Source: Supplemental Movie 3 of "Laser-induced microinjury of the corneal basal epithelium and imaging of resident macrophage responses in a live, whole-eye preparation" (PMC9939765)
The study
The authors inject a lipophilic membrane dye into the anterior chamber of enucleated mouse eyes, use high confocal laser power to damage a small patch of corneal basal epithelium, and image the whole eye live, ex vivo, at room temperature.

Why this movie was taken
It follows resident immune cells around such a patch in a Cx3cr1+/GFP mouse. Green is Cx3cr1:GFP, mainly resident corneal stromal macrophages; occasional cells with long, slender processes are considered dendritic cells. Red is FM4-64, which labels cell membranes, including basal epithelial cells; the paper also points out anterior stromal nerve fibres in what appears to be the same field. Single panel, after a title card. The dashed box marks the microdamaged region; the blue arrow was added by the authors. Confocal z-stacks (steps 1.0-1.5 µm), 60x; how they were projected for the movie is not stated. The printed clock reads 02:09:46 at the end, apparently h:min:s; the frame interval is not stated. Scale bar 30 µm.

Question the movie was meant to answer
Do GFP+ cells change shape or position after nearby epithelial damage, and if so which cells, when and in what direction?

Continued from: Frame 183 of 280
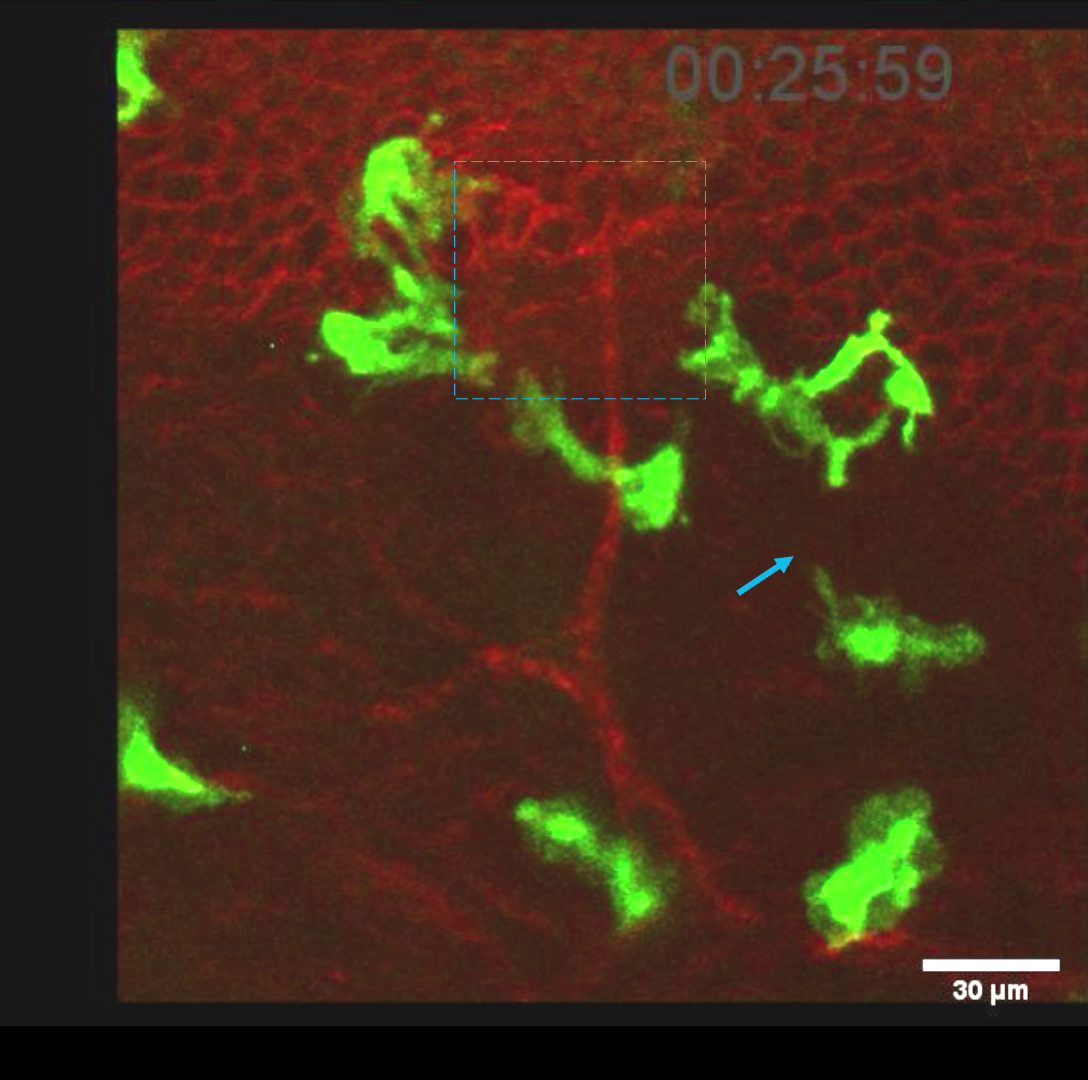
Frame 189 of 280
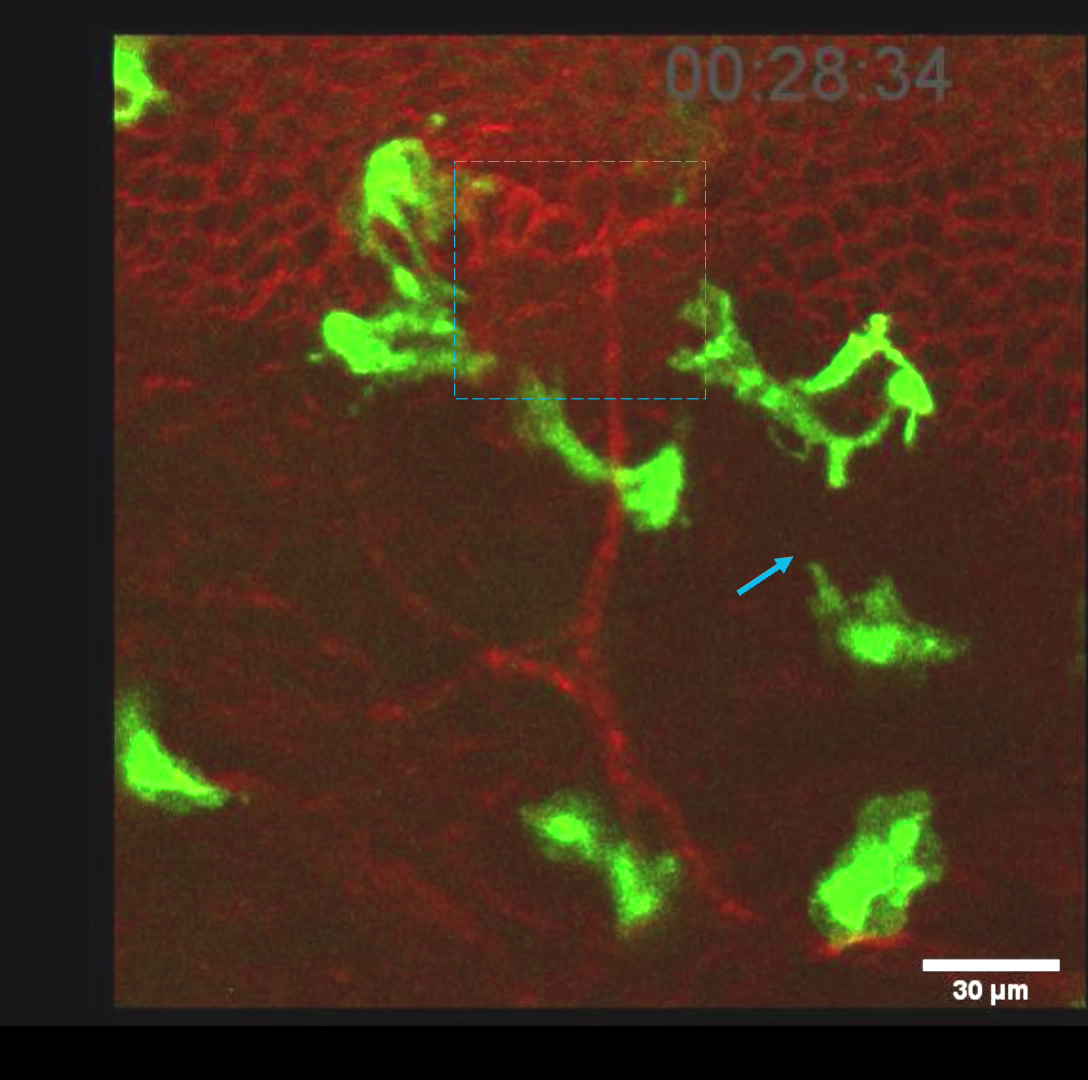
The near macrophages are now mostly holding the ground they gained, with only the right-hand macrophage still edging into the injury. Its lower lobe gains roughly 2 µm in about two and a half minutes while its rear foot stays put; the cells below and to the lower left keep their processes inside the patch with little net advance. They may be nearing the source of the cue, meeting damaged tissue, or simply pausing.

The arrowed cell reshapes more. Its shortened first projection persists at about the same length and thickens at the base, a second short protrusion rises beside it, and the opposite process shortens by a few micrometres. Both protrusions face broadly toward the injury side, but the cell body stays put, so this could be weak polarization or continued probing.

Other distant macrophages also trim and swap small extensions without common direction, consistent with surveillance.

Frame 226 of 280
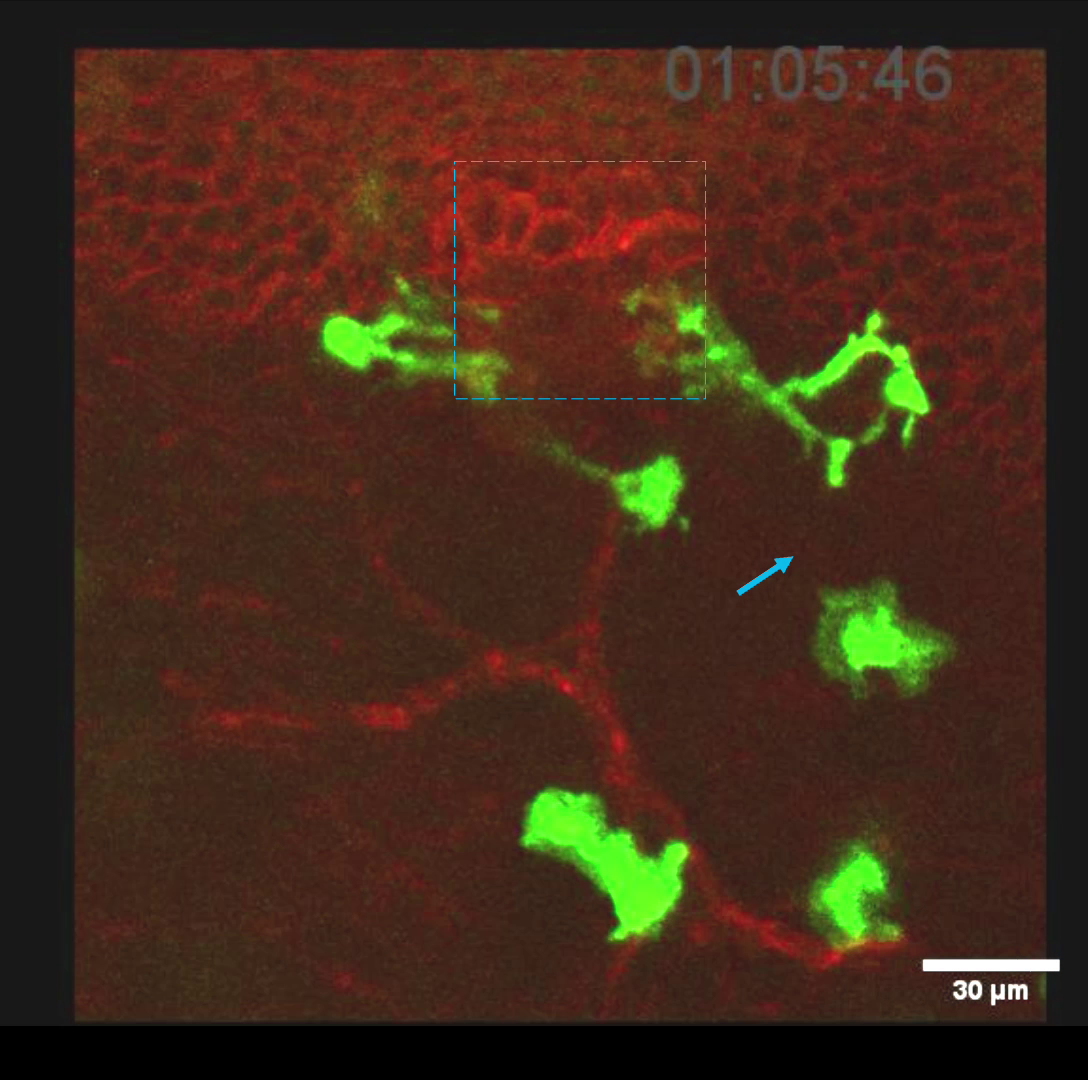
The macrophage to the right of the injury keeps its polarity for over an hour: its branched tips gain roughly 10 µm into the patch in 37 minutes, about 0.3 µm/min. Its original sheet thins to strands behind a rear foot that stays put, so the cell's visible substance is moving toward the injury. The lower of the two left-hand cells holds its processes inside and gains a few micrometres. This slower phase suggests sustained anchorage or a weakening cue, though neither is visualized. The overlapping dendritic cell keeps its arch, while a thin arm from it becomes visible at the lower patch corner; a companion recording in its plane shows its tips there growing by several micrometres.

The arrowed cell loses its pointed projection by about 31-34 minutes, then makes short lobes around its body without moving, which favours transient probing over an injury response.

The nerve segment in the patch and distant cells dim between about 50 and 58 minutes, and the upper left cell and the process of the cell below fade by 66. This grouped loss points to focal-plane change, not death, migration or retraction. FM4-64 outlines in the patch strengthen while those beside it weaken, consistent with altered damaged membranes rather than repair. The shifting image border shows that drift was corrected, so movement is read relative to the nerve.

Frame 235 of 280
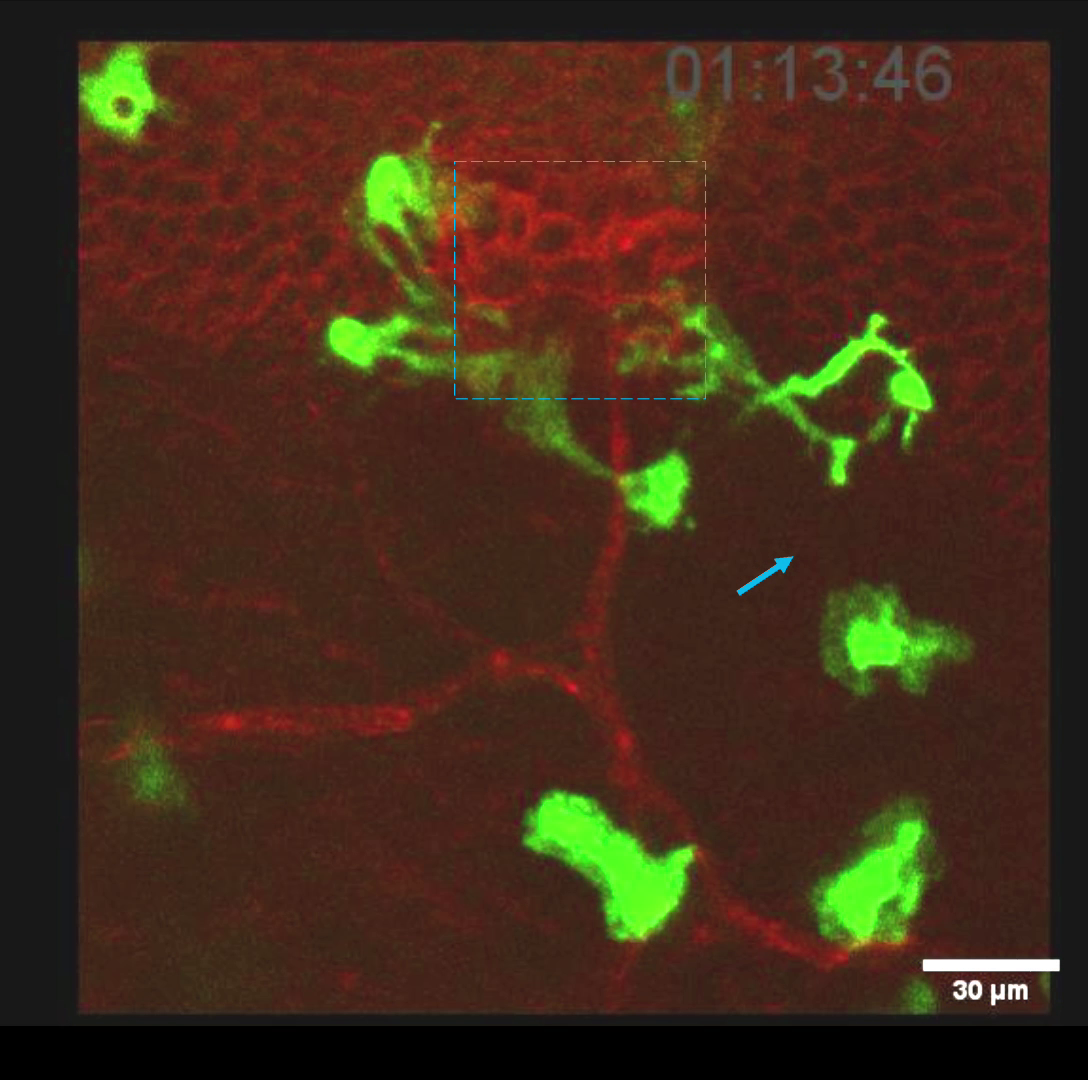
The macrophages around the injury still hold their wound-facing shapes at about 74 minutes. The upper left cell is back, with its body beside the patch and processes running along its edge. The cell below again shows its process, spreading into a broad fan inside the patch, perhaps 3 µm further in than before it faded, and overlapping the left-hand cell's tips in projection. The nerve segment in the patch and several peripheral cells reappear in the same single eight-minute step, so this is restored depth coverage, not new arrival or regrowth. It confirms that the earlier fading was a focus loss and shows that these cells kept their extensions while out of view.

The right-hand macrophage's inner tips lie only about 1-2 µm further in, a gain that could also come from refocusing. The short prongs along the lower patch edge belong to the overlapping dendritic cell, whose arch stays in place. The arrowed cell stays put and lengthens a lobe by about 3-4 µm on the side away from the injury, which fits continued local probing. The fuller FM4-64 outlines in the patch still cannot be read as repair.

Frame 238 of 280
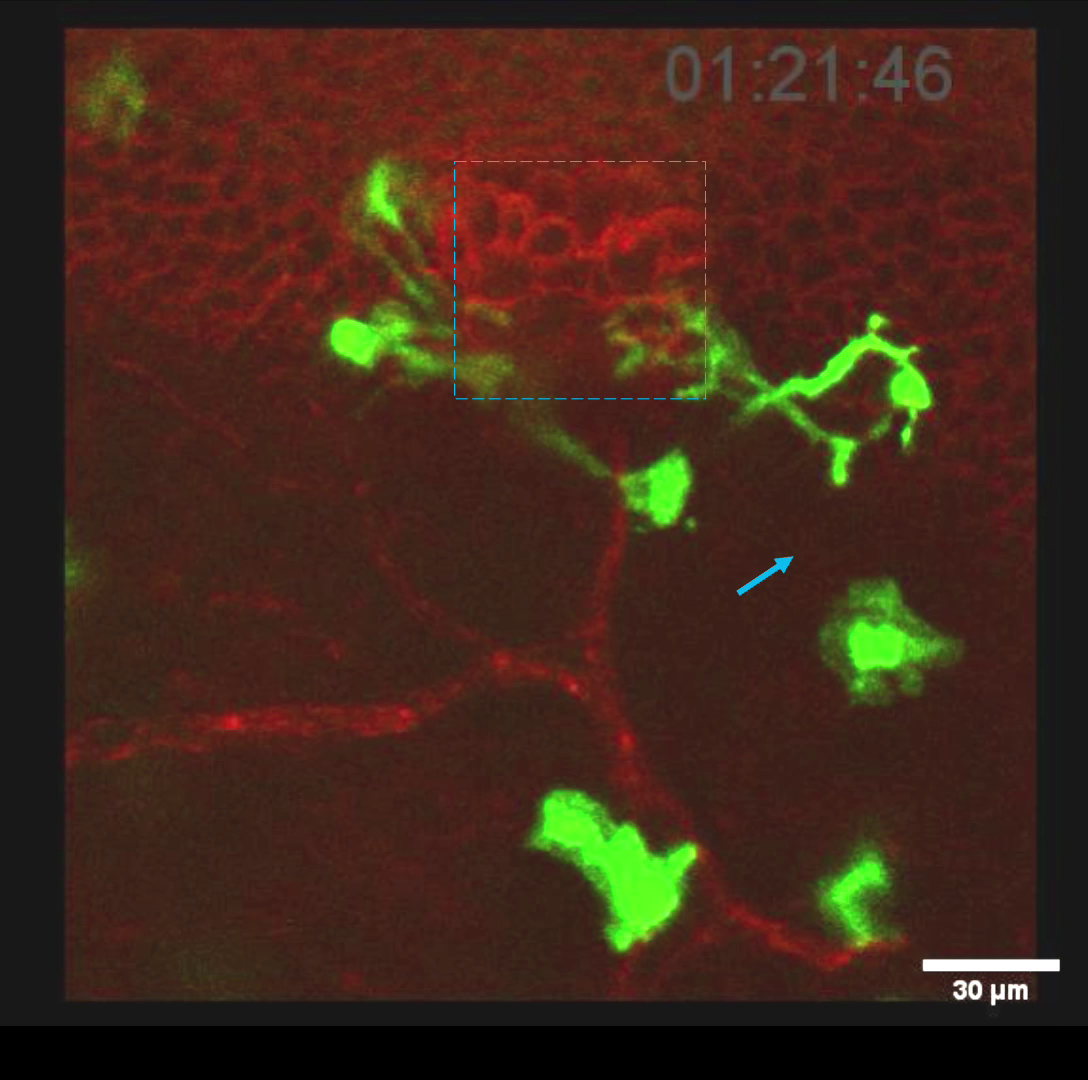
The macrophages facing the injury appear to be maintaining their extensions rather than advancing much. The right-hand macrophage's branched tips stay inside the patch, reaching perhaps 2 µm further, and the arch of the overlapping dendritic cell is unmoved. The lower left cell also keeps its body and wound-facing processes in place. The broad fan from the cell below fades as the nerve segment in the patch, the upper left cell and several peripheral macrophages dim, so lost depth coverage explains this better than retraction.

The arrowed cell trims its outward lobes by about 2 µm and broadens its upper side while its body stays put. The large macrophage beside the lower nerve raises a small bump and extends a tip away from the injury, consistent with undirected surveillance.

Basal cells in the patch still show rounded, irregular FM4-64 outlines, now about 1.7 times as bright as their neighbours. The contrast has built up since the first half hour, across several focus changes, so it probably reflects swelling or extra dye entry in damaged cells rather than repair.

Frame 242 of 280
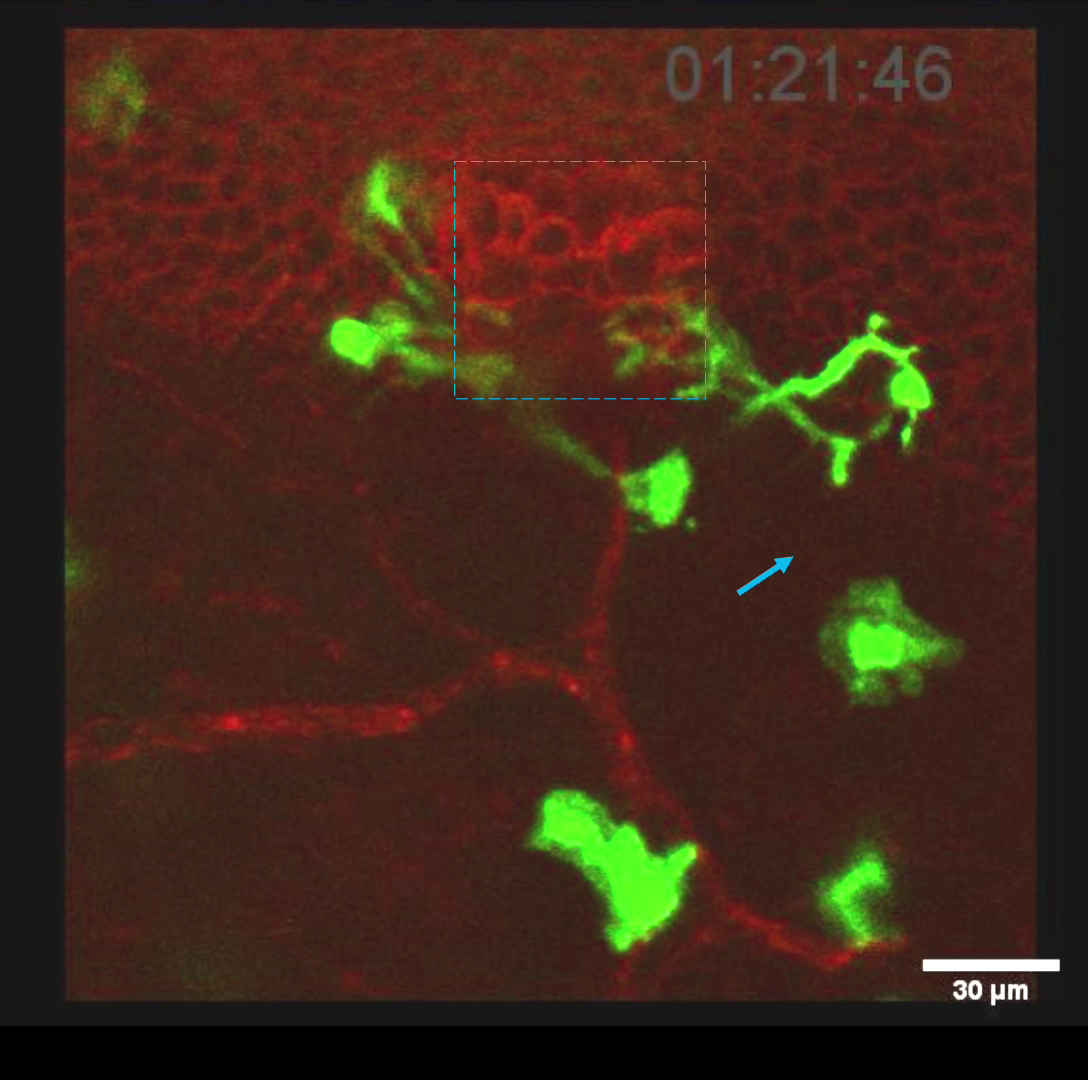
The macrophages and basal cells have had no further time to act. The printed clock stays at 01:21:46 and every cell, nerve and membrane outline repeats unchanged, so the same time point is simply being held on screen. This stillness is not evidence that the near macrophages have arrested or that their guidance cue has gone, and it adds nothing to how long their extensions persist. Rates must be taken from the clock, not from the number of frames.

The held view does show the right-hand macrophage's tips forming a lacy, looped pattern inside the patch, below the brightest rounded FM4-64 outlines. The loops could be processes threading between or around damaged basal cells, as macrophages elsewhere do when they cover or sample injured tissue. Overlap in projection could give the same pattern, and neither contact nor engulfment is shown.

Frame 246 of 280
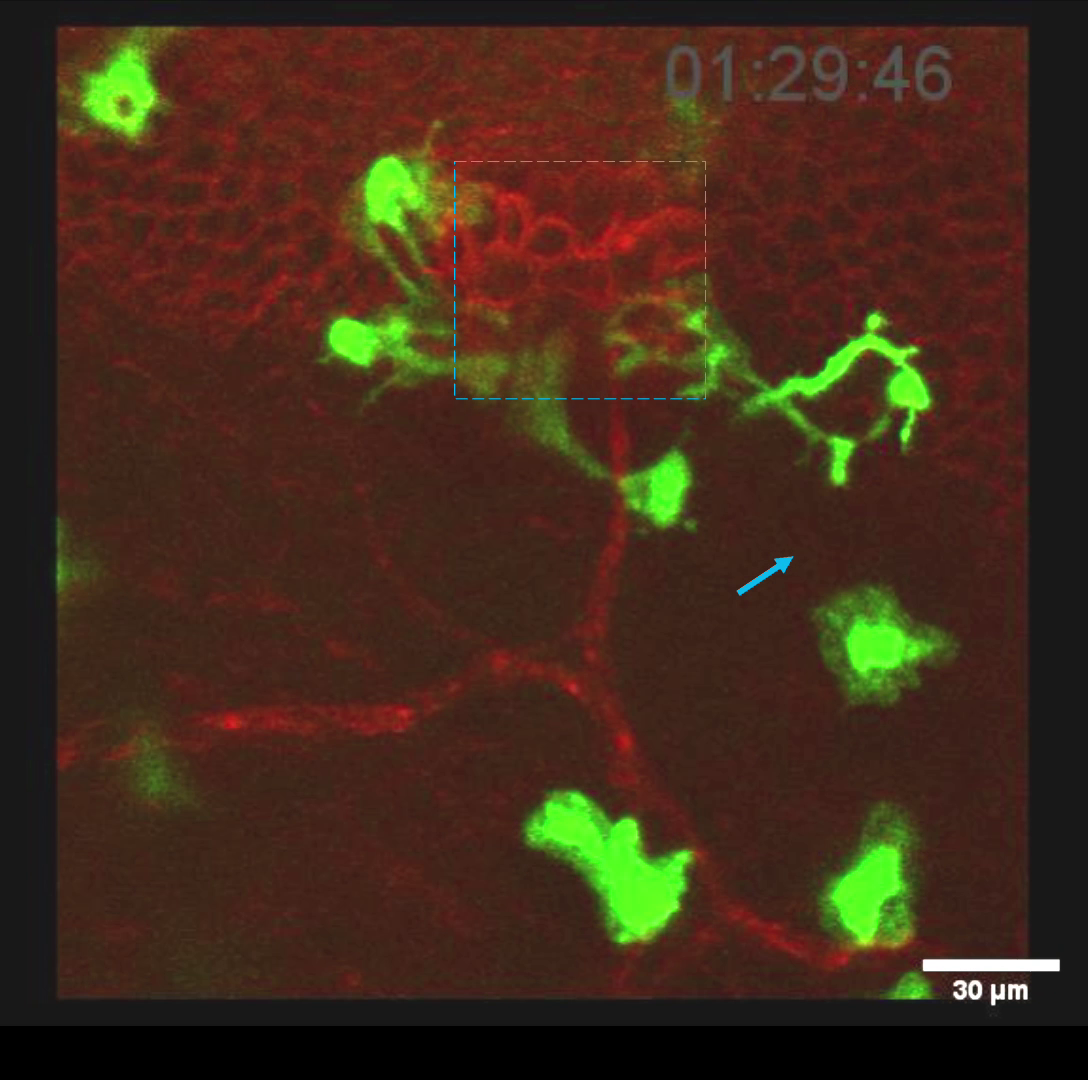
The macrophages around the injury keep their wound-facing shapes at about 90 minutes, with no clear further advance. The right-hand macrophage's looped tips hold position over these eight minutes, as does the arch of the overlapping dendritic cell, suggesting stable anchorage or a weakened cue. The cell below again shows its broad fan at the patch, while the nerve segment there, the upper left cell and several peripheral macrophages also brighten. Depth coverage has returned, so the fan was probably maintained while out of view, and the fuller lower right cell need not have grown.

The arrowed cell rounds out its ruffled margin on several sides around a stationary body. The large macrophage by the lower nerve pulls in its lower tip by about 2 µm as its upper bump becomes more distinct. Neither change is wound-directed, fitting continued surveillance.

Basal cells in the patch keep their rounded, bright FM4-64 outlines despite the depth change, which favours lasting membrane alteration over a focus effect, but shows no repair.

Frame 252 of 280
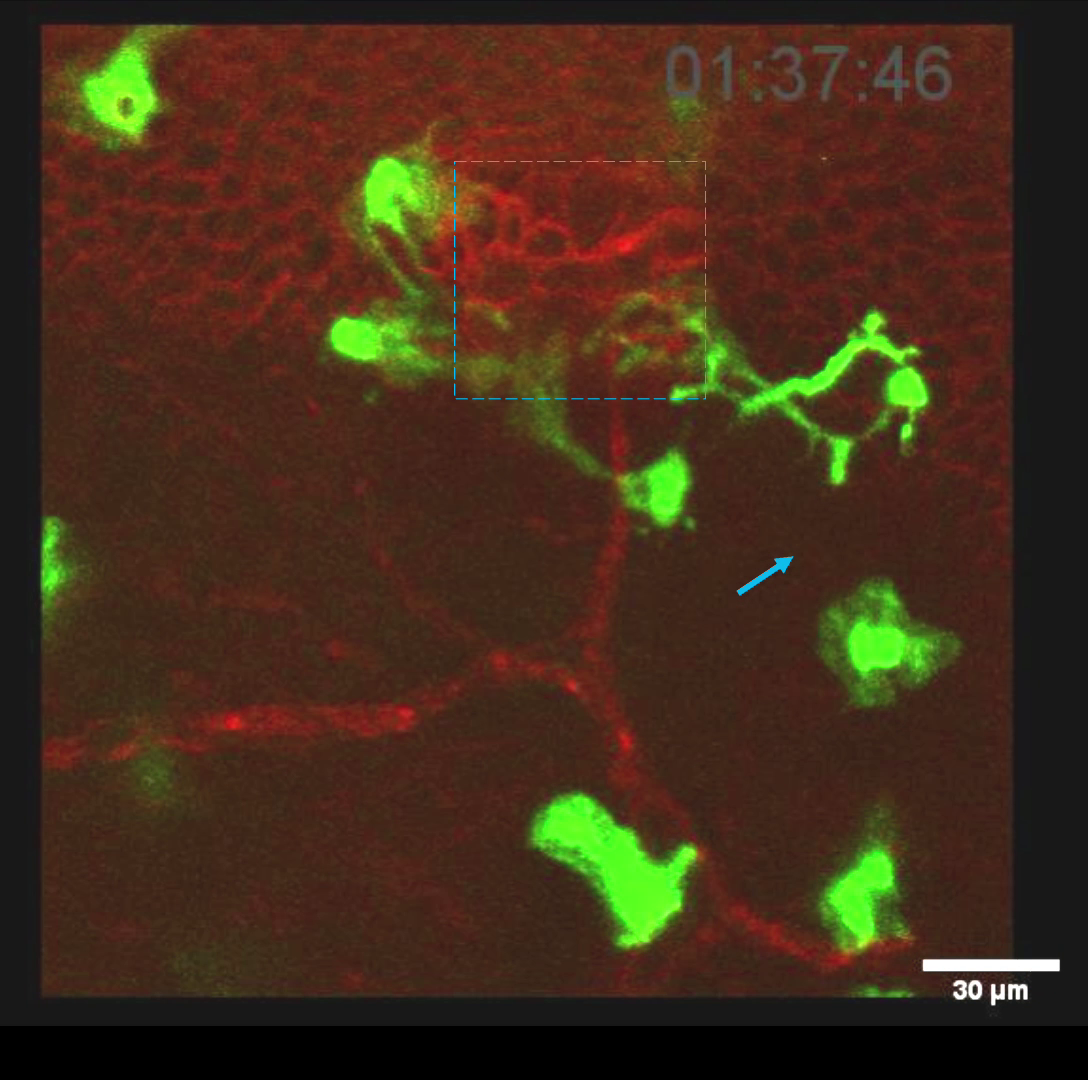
The dendritic cell now shows a local response at the injury: its branch along the lower edge of the patch is brighter and sharper, with a tip gain of about 2-4 µm in eight minutes. A companion recording in its plane shows the same prong lengthening, so this is growth and not only focus, while the cell's arch stays in place. Branch growth from an anchored cell suggests that guidance or adhesion at the wound persists. The overlapping right-hand macrophage keeps its looped tips inside the patch without clear gain. The cell below keeps its fan in the patch. The lower left cell loses its thin outward spikes while keeping its wound-facing processes, consistent with continued polarity.

The large macrophage by the lower nerve resorbs its bump, and the arrowed cell broadens the lobe facing away from the injury around a stationary body. Both fit transient surveillance. The lower right cell also looks smaller, but depth could contribute. The newly visible part of the left-edge cell reflects a shifted field, not arrival.

Basal cells in the patch keep irregular, bright FM4-64 outlines, with no sign of repair.

